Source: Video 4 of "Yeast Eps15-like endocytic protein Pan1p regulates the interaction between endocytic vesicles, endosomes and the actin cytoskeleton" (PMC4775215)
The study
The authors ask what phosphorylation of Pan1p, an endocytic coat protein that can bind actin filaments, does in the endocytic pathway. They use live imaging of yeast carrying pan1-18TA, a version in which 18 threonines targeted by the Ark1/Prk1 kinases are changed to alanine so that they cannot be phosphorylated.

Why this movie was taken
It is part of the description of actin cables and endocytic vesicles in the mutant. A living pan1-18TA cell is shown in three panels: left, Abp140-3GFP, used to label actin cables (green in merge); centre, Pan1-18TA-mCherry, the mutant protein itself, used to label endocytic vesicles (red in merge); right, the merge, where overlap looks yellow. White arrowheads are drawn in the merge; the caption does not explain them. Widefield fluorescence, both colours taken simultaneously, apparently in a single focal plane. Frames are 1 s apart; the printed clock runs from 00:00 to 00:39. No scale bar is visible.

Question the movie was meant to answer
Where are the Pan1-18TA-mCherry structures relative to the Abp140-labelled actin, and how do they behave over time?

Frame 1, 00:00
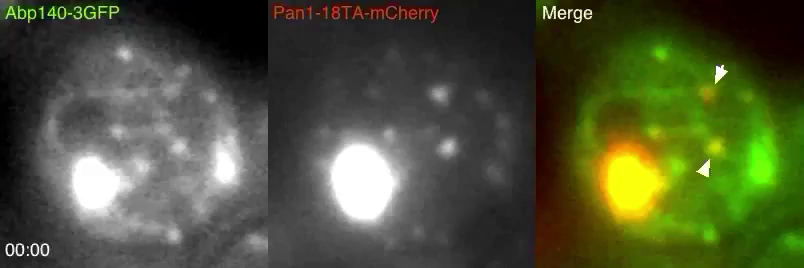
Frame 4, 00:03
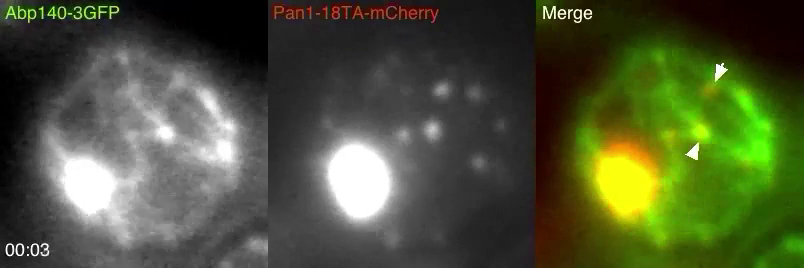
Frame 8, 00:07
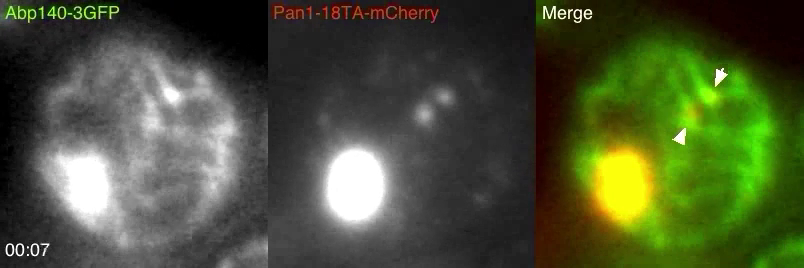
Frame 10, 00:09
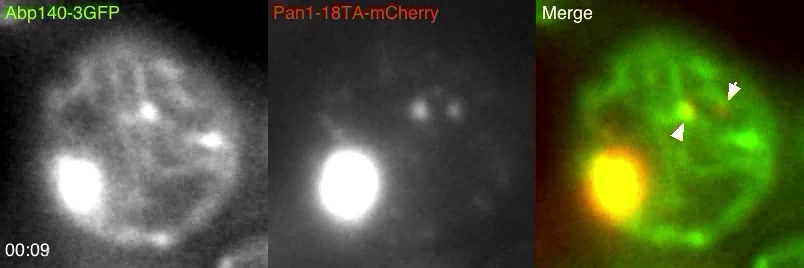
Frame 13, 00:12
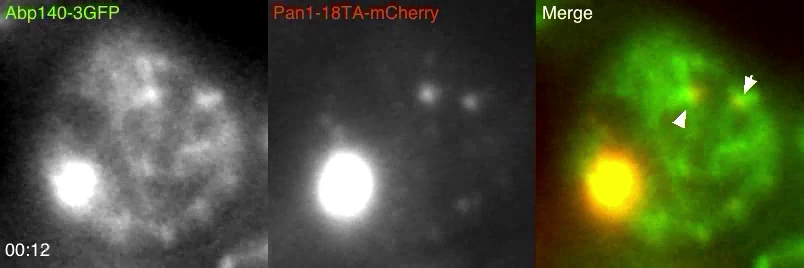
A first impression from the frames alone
A recurring actin-convergence zone lies opposite the mass, which could sit at the receiving end of cable flow. Abp140 repeatedly gathers in the same sector of the cortex (00:00-00:05, 00:08-00:10, 00:19-00:33), and strands run from it into the cell, one nearly reaching the mass at 00:28. The outer punctum moves inward from this zone, and another punctum moves to the mass at 00:31-00:33. Cables assembled by formins at a bud neck or polarity site extend away from that site, so material tethered to them would be carried toward the far end of the cell. If this zone is such a site, lengthwise cable flow could both supply the mass and set its location. No bud or neck is identifiable here, and the two inward movers are not shown to use the same cable.

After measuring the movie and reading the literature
Actin hotspot faces clump; conveyor not shown
In one mutant yeast cell a stretch of the cell edge stays rich in actin cables across from a large actin/Pan1 clump, but whether cables flow from that edge to feed or place the clump is not shown, and clumps in other cells of the same mutant are found both near to and far from the bud.

What could not be tested comes first. The idea needs the zone to be a formin site, cables to grow from it toward the mass, spots to travel from it to the mass, and masses to sit opposite such sites in many cells. There is no neck marker, and the nearest object is cropped at the image edge, so the first test cannot be run. The others gave null or mixed results.

The zone itself is real in this one cell. The brightest cortex outside the mass falls in a 70-degree sector, roughly opposite the mass, in 37 of 40 frames; it is strong early, weak from 9 to 22 s and strong again at 24-33 s. Persistence alone is not special: six of six comparison cells have a favoured sector, at the assumed neck in three. The one mutant cell among them is not one of those three.

Movement does not show a conveyor. All spots together make no net progress to the mass (-0.07 +/- 0.66 px/s, 88 links), whatever the link limit. The outer spot goes outward, inward about 0.9 um, then partly back; the one spot that reaches the mass is first seen in the lower cytoplasm. Actin texture shows no directional flow, although weak flow would be missed. One result goes the other way: Pan1 signal along the zone-to-mass strip leans toward the mass, with p from 0.01 to 0.17 in four uncorrected tests on a few movers.

Other cells disagree with a strict rule. In Video 3, one budded mutant mother keeps its clump beside the neck, drifting toward it; in another the clump retreats from the bud side with a strand pointing back to the bud, as flow would predict. In Fig. 2A, 9 of 13 clumps lie in the far half by eye (p 0.15), while Fig. 5B and Fig. 6-supplement 1A show bud-facing clumps. Clumps are still seen after SMIFH2 but move less, so cables move clumps; that they choose their place is untested.

The source already reports cable-linked clumps, formin-dependent clump motion and vesicle carriage by cable flow, and neck-to-rear cable growth is established. What remains open is clump position relative to the neck, which needs a septin marker and many cells. I give the conveyor idea about 15%.

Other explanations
1. Formin zone drives cable flow that supplies and positions the mass (about 15%). For: near-opposite geometry; neck cables extend to the mother rear at 0.3-0.7 um/s; one 0.5 um inward step in 1 s; Pan1 strip lean, p 0.01-0.17; 1 Video 3 clump retreats from the bud side; Fig. 2A, 9 of 13 clumps in the far half, 3 near, 1 level, sign test p 0.15, angles by eye. Against: no net movement over all spots, arrival not from the zone and outward runs, no Abp140 flow, 1 Video 3 clump at the neck, bud-facing clumps also in Fig. 5B and Fig. 6-suppl. 1A by eye.
2. Mutant actin bundles or patches gathered at the cortex, unrelated to a formin site (about 17%). For: cables less polarised and aggregated in this mutant; bright sectors away from the assumed neck in 3 of 6 cells. Against: same angle recurs after a dim interval.
3. Optical effect of the right-edge object or tilt (about 3%). Against: fine, fast-changing filaments are resolved there.

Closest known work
Nearest opened: PMC4775215 (source, by keyword): same cell, vesicles carried by cable flow, formin-dependent clump motion; no zone-to-clump geometry.
PMC7900418 (opened by keyword): Bnr1 at the neck builds cables toward the mother rear at 0.3-0.7 um/s; retrograde treadmilling cited as keeping damaged organelles and proteins out of the bud. Same principle, no Pan1 clump.
PMC8628263 (opened by keyword): same group, pan1-18TA clumps need Pan1, Sla2 and Ent1/2 actin binding; no position relative to the neck in the passages read.
PMC4480850 and PMC4117435: abstracts only (cables from neck to mother rear; mother-biased protein aggregates). Huckaba 2004 known only as cited.
Left as possibly new: where the clump sits relative to the neck, which I could not establish.

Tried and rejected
First report wording "2 of 2" Video 6 mothers dropped: it left out the 3-min mother, which has a cell above it; the full count is 3 of 6. First cortical masks leaked and missed the zone. The earlier report had no null for the Pan1 strip; run now, it leans toward the mass. The Abp140 flow test sees only strong steady flow. Linking can swap identities. Fig. 2A and neck angles are by eye. Right-edge object undecidable.

